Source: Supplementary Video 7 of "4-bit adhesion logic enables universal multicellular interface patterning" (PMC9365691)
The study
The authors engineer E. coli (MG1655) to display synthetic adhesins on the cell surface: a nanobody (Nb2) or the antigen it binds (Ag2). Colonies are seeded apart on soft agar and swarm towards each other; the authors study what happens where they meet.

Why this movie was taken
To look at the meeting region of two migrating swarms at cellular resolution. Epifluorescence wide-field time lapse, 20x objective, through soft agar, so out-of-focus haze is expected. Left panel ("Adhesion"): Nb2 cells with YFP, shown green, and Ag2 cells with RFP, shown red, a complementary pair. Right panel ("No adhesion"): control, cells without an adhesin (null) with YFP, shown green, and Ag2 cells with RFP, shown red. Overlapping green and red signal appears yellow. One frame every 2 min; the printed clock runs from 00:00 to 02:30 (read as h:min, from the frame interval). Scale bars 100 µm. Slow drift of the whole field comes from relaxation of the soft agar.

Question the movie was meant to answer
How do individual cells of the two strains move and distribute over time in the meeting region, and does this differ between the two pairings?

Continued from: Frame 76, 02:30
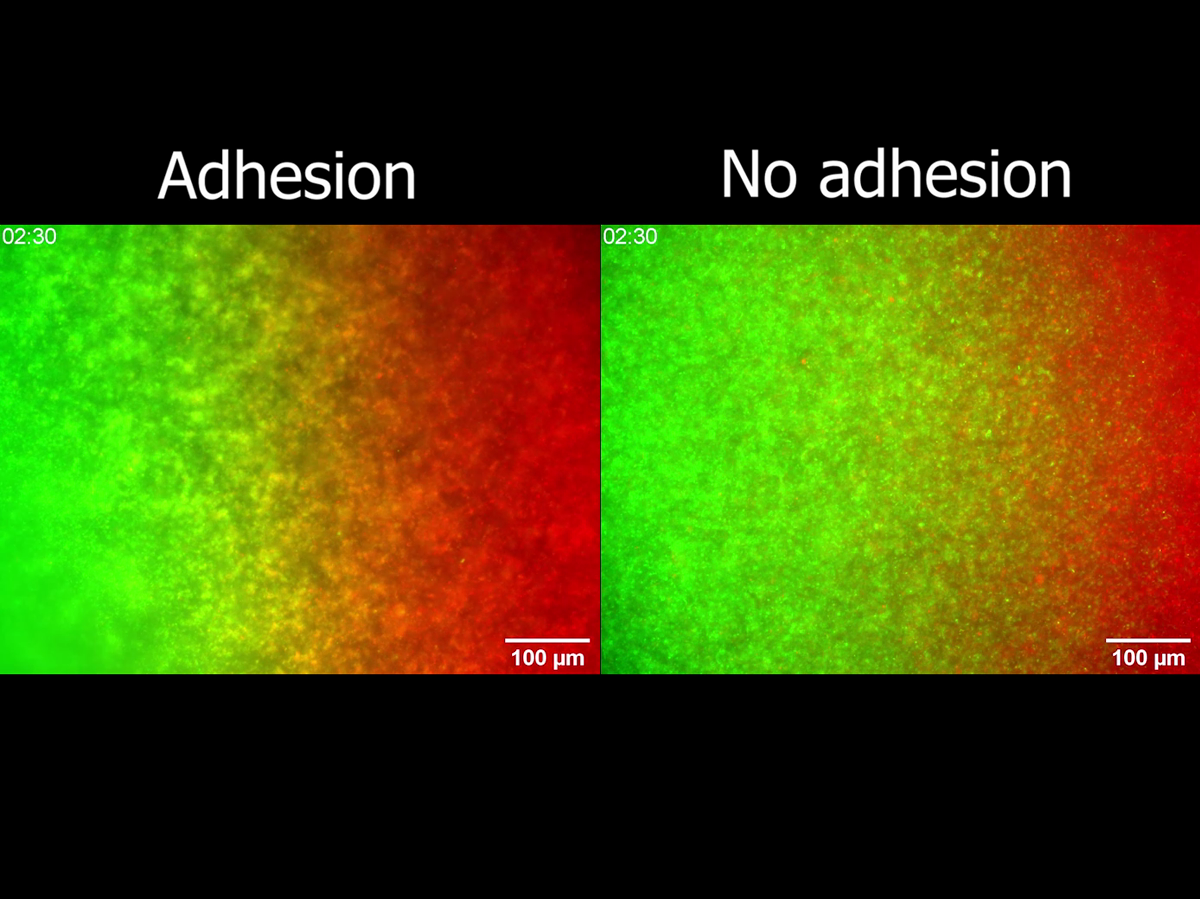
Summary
Flagellar swimming carries each *E. coli* strain through the soft agar, and surface binding decides whether cells that meet can separate again. The swarms had already met at 00:00, so first contact is not shown. Small Nb2–Ag2 clusters carrying both YFP and RFP then held their places for tens of minutes, probably because many bonds share the load against flagellar thrust. These clusters grew, mainly from about 00:40: by 02:00–02:30 two-strain patches covered roughly two to three times as much of the contact zone as at 00:00, joined into a coarse network reaching into both flanks. The mixed zone widened from about 245 to 350 µm in the first half hour and then kept its breadth, while the pattern inside became almost completely still after about 02:00.

Null and Ag2 cells interpenetrated across about 500 µm from the start. At 00:30–00:42 haze of both strains swept in from the outer flanks, probably dense second chemotactic bands, and the transition narrowed to about 260 µm. It then recovered to about 420 µm by 01:00 and 460 µm by the end, no broader than at first. Most rods were redrawn every two minutes, and no lasting two-strain network formed. Part of the dimming at 00:32–00:36, and the Nb2 panel's YFP rise and collapse around 02:00, were changes in collected or displayed light. Density probably rose in both pairings, but haze and changing brightness prevent counting.

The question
The movie answers partly. Distribution differs clearly: Nb2 and Ag2 cells gather into growing mixed clusters, then a coarse network, whereas null and Ag2 cells overlap as separate cells. The strongest difference is not the width of mixing, which is larger in the control at most times, but whether the two strains share the same small bodies. Movement is answered indirectly. The Nb2–Ag2 pattern persists between frames far more than the control's, implying trapped versus largely free cells, but two-minute intervals cannot follow swimmers or show captures. A minority of bright control cells, roughly one in five, also stay put for ten minutes, so standing still does not prove adhesion. With one field per pairing, at possibly different stages of swarm arrival, adhesion as the cause is well supported, not proven.

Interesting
1. The still, two-strain network is more pronounced on the Nb2 than on the Ag2 side by 02:14–02:30, and RFP grain strengthens deep among Nb2 cells. Ag2 cells may penetrate farther before capture, or Nb2 cells may be denser. Low to moderate confidence, because brightness and depth differ between flanks. Swap the fluorescent proteins and image confocally.

2. In the control, haze of both strains sweeps along the flanks at 00:30–00:42 at about 1–2 µm/s, while a lodged cell stays in place and in focus. Dense second bands could do this: rings in the study's low-magnification movie expand at about 1 µm/s, and a dense ring meets its partner about an hour after a faint first one. Moderate confidence; uneven illumination or gel relaxation is not excluded. Repeat with non-chemotactic strains, fixed beads in the agar, constant exposure and a wider field.

3. The boundary in the control moves about 110 µm toward Ag2 territory, but gel drift of about 80 µm the same way explains most of it, so unequal spreading of null and Ag2 cells is not established. Low confidence in any remainder. Measure spreading relative to fixed beads and count both strains with labels swapped.

